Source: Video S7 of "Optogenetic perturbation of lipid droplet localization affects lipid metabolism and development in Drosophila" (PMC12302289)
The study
The authors build a light-controlled tool for lipid droplets. A droplet-targeting piece of the protein PLIN2 is fused to mCherry and CRY2; under blue light CRY2 binds its partner CIBN, which can be attached to a kinesin motor or a dynein adaptor. They use it in cultured cells and in Drosophila.

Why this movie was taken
It is one of three matching movies that image microtubules together with the tagged droplets during blue light. This one appears to be the control, by file order and caption: a COS-7 cell with PLIN2(1–191)-mCherry-CRY2 (red, lipid droplets) and EMTB-miRFP647nano3 (magenta, microtubules) but no motor construct. Left panel: both channels merged; right panel: apparently the microtubule channel alone. Live confocal imaging, labelled "Blue light stimulation"; stimulation lasts 30 min. The printed clock is hours:minutes and runs from 00:01 to 00:29 in the frames used. Playback 10 frames per second. Scale bar 10 µm.

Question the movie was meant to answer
Without an added motor construct, what do the lipid droplets and the microtubule network do during blue light, and where are the droplets relative to the microtubules?

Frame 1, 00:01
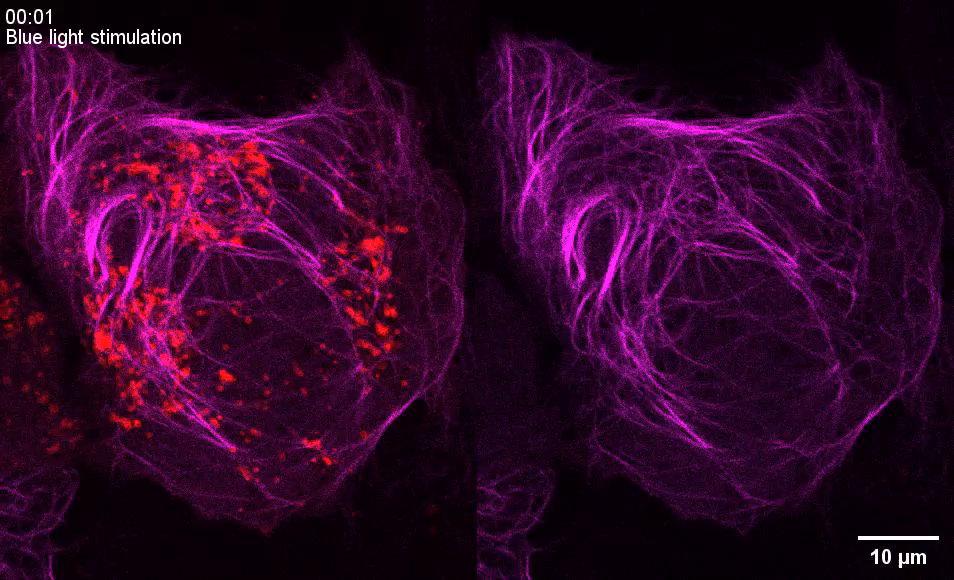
Lipid droplets store neutral lipid inside a phospholipid monolayer, and PLIN2(1–191) anchors mCherry-CRY2 to that surface. In other work, droplets travel along microtubules when kinesin pulls them toward plus ends, mostly at the cell edge, or dynein pulls them toward minus ends, mostly near the cell centre. Blue light makes CRY2 bind CIBN, but this cell apparently has no CIBN-linked motor, so the light should recruit no extra force. The movie therefore tests what endogenous motors, crowding and light alone do; CRY2 can also self-associate in blue light, which might by itself draw droplets together.

At 00:01 the droplets sit mostly in the cell interior, in clusters flanking a large region crossed by few filaments, probably the nucleus, while the outer cytoplasm holds few. Many droplets lie along or between microtubules marked by EMTB, though overlap in one optical section does not prove attachment. The microtubules form a dense network with thick curved bundles, one looping beside the presumed nucleus, and finer filaments reaching the margin. Some bundling could reflect EMTB expression, since microtubule-binding probes can stabilise filaments. Tracks to the periphery thus already exist, so sparse peripheral droplets do not reflect missing microtubules. This is one minute into the light, not a dark baseline.

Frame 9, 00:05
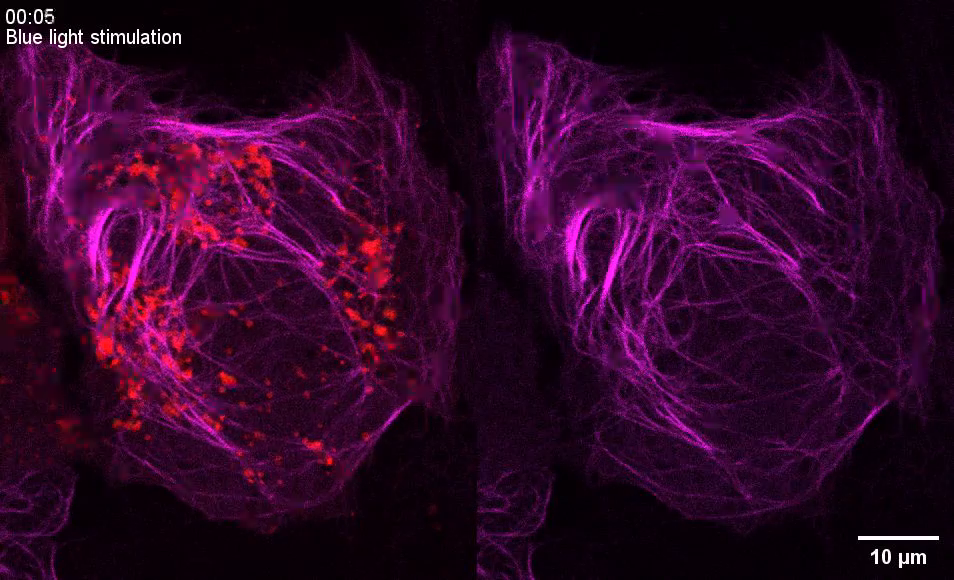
Four minutes into the light, the droplets stay where they were. The clusters around the presumed nucleus keep their positions and overall shape, moving by only about 0.3 µm or less, and no new group appears in the outer cytoplasm. In related COS1 cells, endogenous kinesin-1 and dynein carry droplets both ways along microtubules (PMC4976208), and in the matching movie Video S8, which appears to carry the kinesin construct, droplets already crowd the cell corners by 00:05. The droplets here are therefore probably held by tethering, crowding or balanced endogenous motors. Brief back-and-forth runs could still fall between images. The clusters do not visibly tighten either, so CRY2 self-association has no obvious effect yet.

The thick microtubule bundles, including the loop beside the nucleus, persist, as expected of stabilised filaments, and the filaments fanning across the nuclear region change little. The main change is at the right margin: the long curved band of microtubules that outlined its lower half draws inward by roughly a micrometre, probably because the cell edge there starts to pull in, though filament bending is possible. Image compression smears this margin at 00:05, so the distance is approximate.

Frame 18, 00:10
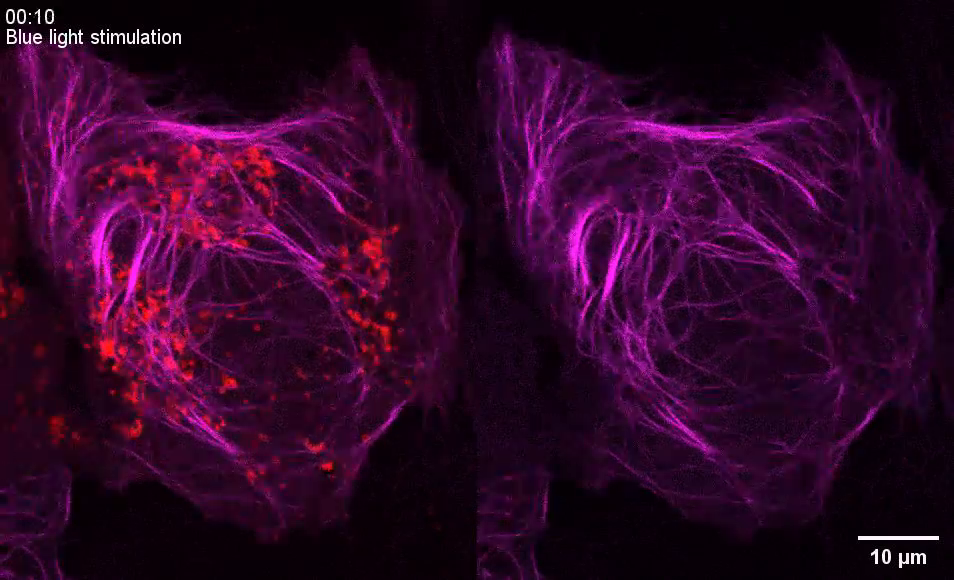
Ten minutes into the light, the droplets still show no net transport. The clusters above and on either side of the presumed nucleus keep their places, and the outer cytoplasm gains no new group. Droplets at the lower end of the left cluster shift or regroup by a micrometre or two, with no shared direction toward the edge or centre. This looks more like local jostling or short endogenous motor runs than a sustained pull, although focus drift could contribute. Activated CRY2 still does not visibly compact the clusters.

The looped bundle and the thick bundle along the upper margin barely move, so the droplets remain among a stable set of microtubules, probably crosslinked or stabilised. Fine filaments over the nuclear region change modestly. Along the lower right margin the curved band no longer shows as one continuous line, and its brightest remnant lies a further half micrometre or so inward, consistent with continued edge withdrawal; compression blurs detail here, so it is not evidence of depolymerisation. The droplets' immobility cannot be put down to a general loss of tracks.

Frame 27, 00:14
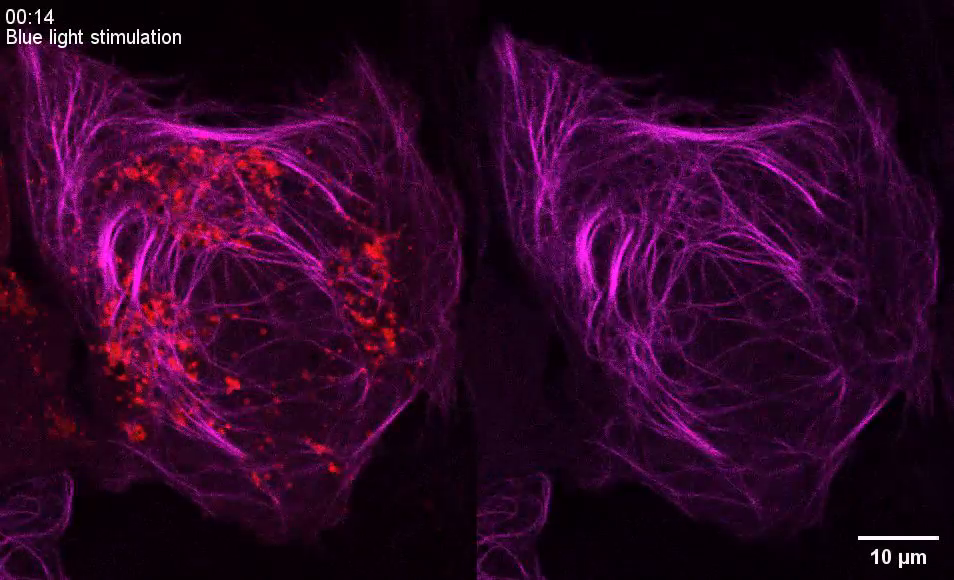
Fourteen minutes into the light, nearly halfway through, the droplets still undergo no net transport along tracks. All three clusters around the presumed nucleus persist, and the outer cytoplasm gains no substantial group. The left cluster moves inward by about 0.7 µm and the neighbouring looped microtubule bundle moves with it, while the right cluster shifts less than half as far. Droplets and tracks moving together, by different amounts in different places, suggest that the left cytoplasm is deforming rather than that motors haul droplets. The clusters also remain loose, so any CRY2 self-association is still too weak to compact them visibly.

The right margin is sharp again and shows a real change: the lower half of its curved microtubule band has given way to kinked strands about 2 µm inside its starting line, with a shallow notch above them and fine spikes trailing outside. This edge has probably retracted, leaving spikes like retraction fibres, and bent or rearranged its microtubules; loss of some filaments cannot be excluded. Other filaments arch across the nuclear region. The network still extends close to the edge, so droplets stay put although tracks to the periphery remain, as expected if light recruits no added motor.

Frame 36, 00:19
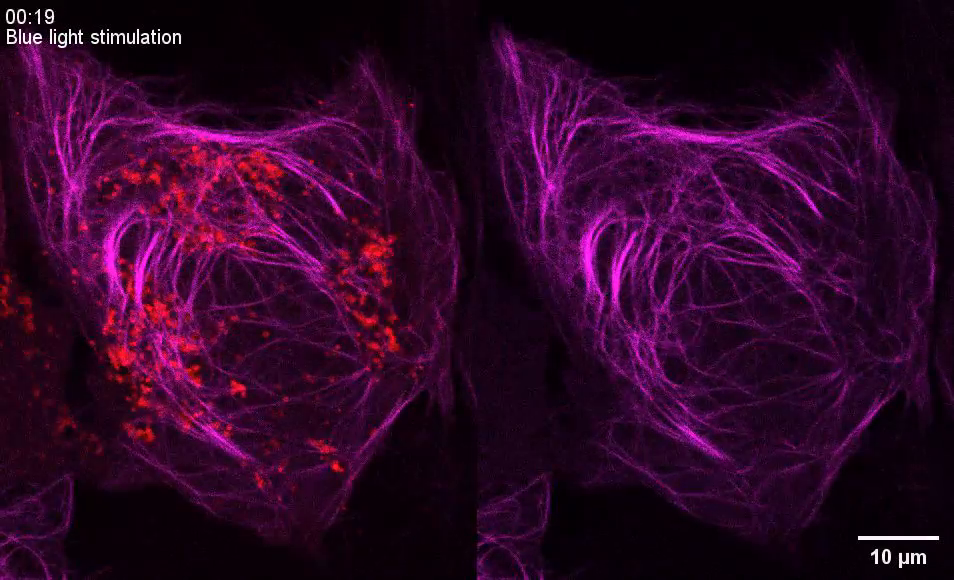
Nineteen minutes into the light, the cell is slowly changing shape while the droplets still show no net transport. The looped bundle beside the presumed nucleus moves inward again by about half a micrometre. Its outer limb has come more than a micrometre closer to the inner bundle since 00:01, and the inner bundle now bows instead of running straight. The parallel strands beside it were there from the start and keep their spacing, so the bundles are being pushed and bent together rather than splaying apart. At the same time the cytoplasm at the lower corner begins to extend faintly outward by up to about 2 µm. Below the right-hand droplet cluster, filaments that already met at one point at 00:01 now fan more clearly across the nuclear region. This could be a crossing or anchoring site; nothing here identifies it as the centrosome.

Droplets beside these changing filaments shift by about a micrometre or less, and the clusters keep their places and loose texture, probably held by crowding, tethers or balanced motors. One small spot now lies near the upper right margin, but a single spot could be an endogenous run or a droplet entering focus, and is not peripheral accumulation.

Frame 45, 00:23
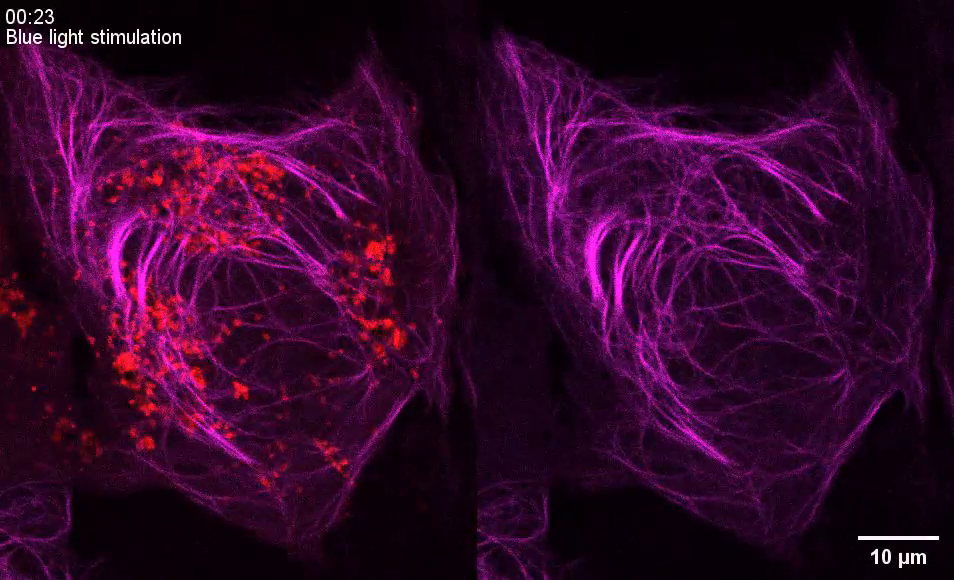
Twenty-three minutes into the light, droplets regroup locally but still show no sustained transport. In the lower part of the right-hand cluster, previously separate droplets draw together into a band and clump, so the largest joined patch there grows from about 4 to 12 µm². Each moves only about a micrometre or two, with no common direction toward edge or centre. The compact upper clump of the same cluster has been there since the first minute and hardly changes. Endogenous motors, droplet contacts or weak CRY2 self-association could cause the lower gathering. The other main clusters stay loose, so general light-driven clustering is not evident. The small spot near the upper right margin has hardly moved, so it is not following a continuing outward run.

The left cluster and adjacent looped bundle again shift inward together by about 0.6 µm, more like shared cytoplasmic movement than hauling along tracks. Meanwhile the notch in the right margin deepens and the lower corner pushes further outward into a point, so the cell narrows on both flanks and lengthens at one corner. Droplets remain interspersed with the deforming microtubule network without redistributing along it.

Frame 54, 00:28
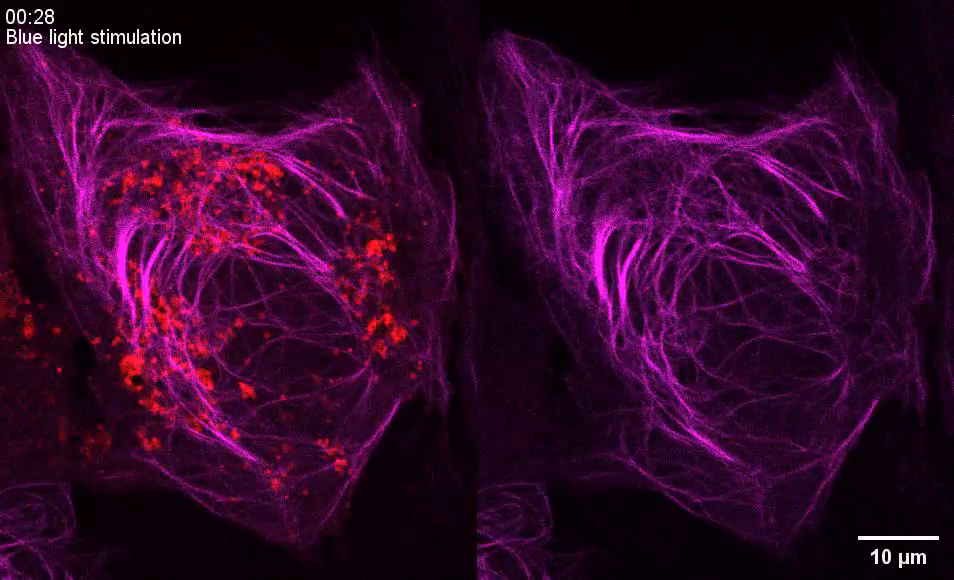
Twenty-eight minutes into the light, the droplets still have not redistributed along the microtubules. The clusters keep their places around the presumed nucleus, and the lone spot near the upper right margin has hardly moved. In the right-hand cluster the upper clump is much as before, while the lower droplets close around a small dark space, perhaps an unlabelled organelle. The joined lower patch has persisted since 00:23 rather than falling apart, so this gathering is lasting on the scale of minutes. It remains confined to part of one cluster, which weak CRY2 self-association, packing around an organelle or endogenous motors could all explain.

The left cluster and looped bundle move inward together by a little under another micrometre, whereas the upper bundle and right cluster barely shift. Uniform stage drift therefore fits poorly; the cytoplasm on that side is probably deforming, carrying droplets and tracks together. The opposite margin also keeps drawing in, and the bundle along the lower right edge loses its visible upper end beside the notch, through edge retraction, filament rearrangement or focus change. Without an added motor, droplets remain interspersed with an extended network but show only local movement, though light-independent effects cannot be separated without a dark baseline.

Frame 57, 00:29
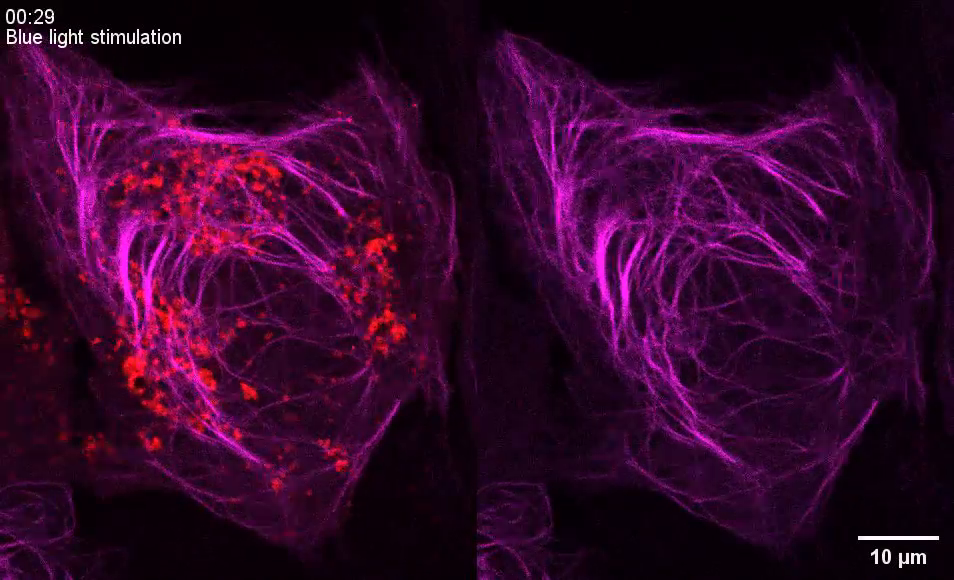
Over the last minute or so, the droplets and microtubules barely change, so the recording ends without net droplet transport along tracks. The clusters keep their places around the presumed nucleus, and the lone spot near the upper right margin stays put. Droplets low in the left cluster shift inward by about a quarter of a micrometre, together with the looped bundle, and the lower group of the right cluster tightens slightly, which is no more than earlier jostling. The looped bundle and its parallel strands hold their shape.

A micrometre-wide dark space in the left cluster keeps its labelled border. Since PLIN2(1–191) coats droplet surfaces, this could be a large droplet's unlabelled core, or small droplets packed around another organelle.

The droplets therefore remain interspersed with microtubules that reach the periphery, consistent with tracks plus blue light being insufficient to redistribute them without an added motor. This single cell cannot distinguish tethering, crowding and balanced endogenous motors as the cause.

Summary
Lipid droplets carry PLIN2(1–191)-mCherry-CRY2 on their surface, and EMTB marks microtubules, the tracks for kinesin and dynein. With apparently no CIBN-linked motor, blue light should recruit no added force. At 00:01 droplets sit in loose clusters around a presumed nucleus, while microtubules reach a droplet-poor periphery. Through 00:10 and 00:19 the clusters persist and droplets only jostle. From about 00:05 the lower right margin draws inward, its curved microtubule band breaking into kinked strands with a notch by 00:14, and from about 00:19 the lower corner extends. Around 00:23 droplets low in the right cluster join into a larger patch, which stays and closes around a dark space by 00:28; the other main clusters stay loose, so CRY2-driven clustering is at most local. By 00:29 small inward shifts on the left have added up: looped bundle and neighbouring droplets lie roughly 3–4 µm from their starting places, while the right cluster has moved about 1 µm. Left droplets moved with their microtubules, to within about half a micrometre on average, so deforming cytoplasm probably carried them rather than motors hauling them along tracks.

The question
Without an added motor, droplets remain around the presumed nucleus, interspersed among microtubules, with no accumulation at the edge or collapse to one central site. The smoothed droplet map at 00:29 still correlates 0.88 with that at 00:01. The matching movies fall to 0.21 (Video S8, where droplets pile up at cell corners) and 0.58 (Video S9, where they leave an outlying process and gather by the nucleus). The network stays extended, with persistent thick bundles and remodelling fine filaments. Frames 00:01, 00:10, 00:19 and 00:29 show the persistent distribution; 00:23 shows local regrouping. The movie answers clearly for net redistribution in this cell, but only partly overall. Overlap in an optical section cannot prove attachment, images about 1.5 min apart can miss brief runs, there is no dark baseline, and one cell cannot establish the general behaviour. The control's identity is inferred from file order, caption and the contrast with the other two movies.

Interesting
1. The cell deforms while droplets keep their arrangement. The left cytoplasm, looped bundle and droplets move inward by 3–4 µm, the limbs of the loop come about 2 µm closer, strands at the lower right margin draw inward by about 3–4 µm, and the lower corner extends by about 3–4 µm. Actomyosin contraction, edge retraction or light stress could cause this. The movement is clear; its cause is uncertain. Dark controls, an actin marker and myosin inhibition would test light dependence and contractility.

2. Droplet label increasingly outlines dark, micrometre-wide spaces in the left and right clusters, clearest at 00:28–00:29. Droplets may have enlarged or fused, leaving a resolvable unlabelled core, or surrounded another organelle. CRY2 self-association might help hold them together; in other work mCherry-CRY2 (the photolyase-homology region alone) clusters little in the cytoplasm, but concentrating it on a membrane promotes clustering (PMC5482817). Confidence is low, because focus also matters. A neutral-lipid dye, organelle markers, z-stacks and a version lacking CRY2 would distinguish these.

3. Fine microtubules converge below the right cluster from 00:01 onward, more clearly after 00:14. This could be a noncentrosomal anchoring site, the centrosome, or simply crossing filaments. The convergence is moderately certain, its identity unknown. Gamma-tubulin or CAMSAP staining, with EB1 comet tracking, would reveal nucleation, anchoring and polarity, and so which way each motor would travel there.

